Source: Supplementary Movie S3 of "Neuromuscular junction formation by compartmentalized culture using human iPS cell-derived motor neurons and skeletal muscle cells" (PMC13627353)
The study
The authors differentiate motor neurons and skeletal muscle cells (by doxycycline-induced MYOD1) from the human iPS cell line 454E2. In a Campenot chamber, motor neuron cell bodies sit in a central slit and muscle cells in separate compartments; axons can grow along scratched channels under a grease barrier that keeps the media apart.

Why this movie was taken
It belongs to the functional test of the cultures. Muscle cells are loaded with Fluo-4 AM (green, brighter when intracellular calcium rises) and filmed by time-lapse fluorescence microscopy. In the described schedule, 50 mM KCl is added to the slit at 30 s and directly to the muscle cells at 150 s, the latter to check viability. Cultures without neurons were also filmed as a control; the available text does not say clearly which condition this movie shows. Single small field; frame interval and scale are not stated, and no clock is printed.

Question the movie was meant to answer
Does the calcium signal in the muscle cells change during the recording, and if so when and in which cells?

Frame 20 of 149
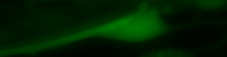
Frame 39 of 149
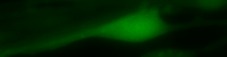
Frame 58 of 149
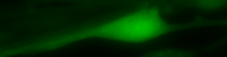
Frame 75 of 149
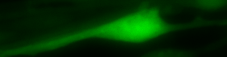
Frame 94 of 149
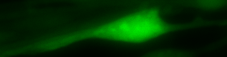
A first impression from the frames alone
Each strand transient is followed or accompanied by a faster calcium climb in the body below. Seen: the strand and knob peak near frames 25-28 and again near 69-73. The body steepens after about frame 35 and again from about frame 64, then crests near frame 83. The strand signal is brief and repeats, while the body's gains accumulate like a leaky integrator. Most neighbours stay nearly flat. Inference: the strand could drive the body through contact, gap junctions or a released signal; both could share an axon; or two active cells could coincide by chance. The body also steepens near frame 49 with no strand event, which weakens strict coupling.

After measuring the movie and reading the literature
Two touching cells flicker, with no proven link
A thin strand flashes with calcium twice while the muscle cell beneath it brightens slowly; the cell speeds up slightly during both flashes, but it also speeds up between them, so two events cannot separate a link from chance.

A slender strand lies across a broad muscle cell. Does each calcium flash in the strand make the cell beneath fill faster? There is one such pair and two flashes, and the tests that would prove a link (blockers, ablation, more pairs) cannot be run on this file. The shift tests that can be run do not favour a link.

The strand is a distinct active structure. Its far end rises about 75%, peaks at frame 26 and is half-decayed by 34; a weaker flash peaks about 69-74. The body climbs to about twice its early level by frame 85. Shared lamp steps of 3-5% occur, including one into frame 37, near the reported first acceleration.

The observation is partly right. The body quickens during the strand's rise in 2 of 2 events. Blur does not account for the first in the far body: 0.33 grey levels per frame seen, 0.01 predicted. This corrected my earlier reading. The second survives four lamp references, with varying size.

The stronger claim, that body gains follow the strand, is not supported. The body also accelerates at 37-55 while the strand is quiet, and 42% of its gain falls in frames 36-62; the strand's two rising phases hold 13% and 23%. A leaky integrator fits poorly (R2 0.83), while a single hump without the strand fits at 0.99. Strand terms explain no more of the residual than time-shifted strand traces do (p 0.21 and 0.26). The body's own right process follows neither event, and an upper-right cell not visibly touching the strand quickens at the second but not the first.

Neither direction nor mechanism is tested. Onset nearer the body in both events, weak KCl responses in both structures, and a rate correlation with the body slightly ahead would suit body-to-strand spread or one cell as well as the reverse. None of five other movies shows a comparable pair; in Movies 1 and 5, crowded cells mostly peak at different times or stay flat. In C2C12, stimulating one myotube left adjacent cells unaffected (PMC5593883).

The paper plots this movie as one responsive cell, Figure S3A curve 3. Its early bump and dip appear in masks that include the strand and fade when the tail is excluded, so the trace probably pools two sources; the authors' polygon is unknown. This does not undermine their claim that some cells respond.

Conclusion: two overlapping active structures, small co-timed changes in two events, no demonstrated coupling. The result is of low interest beyond a caution about drawing regions.

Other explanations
1. Shared drive, such as axons excited by slit KCl or a diffusing signal (about 17%). For: an upper-right cell not visibly touching the strand speeds up at event 2; KCl is added to the slit. Against: that cell slows during event 1 (1.20 to 0.44 %/frame), and most regions stay flat.

2. Strand drives body by contact, gap junction or released signal (about 8%). For: co-timed acceleration in 2 of 2 events, beyond blur. Against: acceleration without the strand at 37-55, failed integrator, flat right process. In C2C12, stimulating one myotube had no effect on adjacent cells (PMC5593883).

3. Body drives strand, or both are compartments of one cell (about 12%). For: in both events onset is earlier nearer the body end; both respond weakly to direct KCl (body x1.14-1.16, strand end x1.42, against x2.5-2.9 in three other cells); the listed rate correlation is largest with the body 3 frames ahead (0.33). Against: the strand collapses at 27-36 while the body keeps rising, with a sharp border.

4. Signals wholly due to lamp, focus or blur (about 1%). Against: opposite directions at 27-36; far-body change exceeds predicted blur.

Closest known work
Nearest opened: PMC5593883 (passages read), light-evoked calcium in C2C12 myotubes. Same: calcium in adjacent muscle cells. Differs: controlled stimulus, and adjacent cells did not respond. Left as new here: only two small co-timed accelerations in one human iPSC pair, indistinguishable from chance.
- PMC13627353 (source, opened): same movie plotted as one trace; no coupling claim.
- PMC11222430 (Methods passages): human iPSC myotubes, Fluo-4, manual regions, ACh stimulus; coupling not addressed in those passages.
- PMC9738074 (passages) and PMC11674136 (passages): related muscle cultures; nothing on neighbour coupling in the passages seen.
- Not opened, search openings only: PMC5823956 (out-of-focus contamination of calcium regions), PMC1513252 (myoblast connexin 43), PMC4827232 (ATP release in depolarised muscle), PMC7712960 (iPSC NMJ).

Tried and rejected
- My first reading that event 1 in the body is largely blur. It rested on subtracting 6% bleed (1.06/0.61 to 0.86/0.77). A fitted blur model predicts 0.01 of the 0.33 seen in the far body, so this was withdrawn.
- Strand-driven leaky integrator, with and without drift: poor fit.
- Lagged correlations and strand terms on hump residuals with circular-shift nulls: p 0.21-0.51.
- Four alternative lamp references: the slope pattern mostly holds, but with lowcell or dark as reference event sizes differ widely.
- NMF unmixing isolated the strand but split the body into unstable parts, so it was not used for timing.
- Wave direction: about 2 frames along the strand; event 2 is mixed with body light.
- Scripts that failed and were rerun: checks.

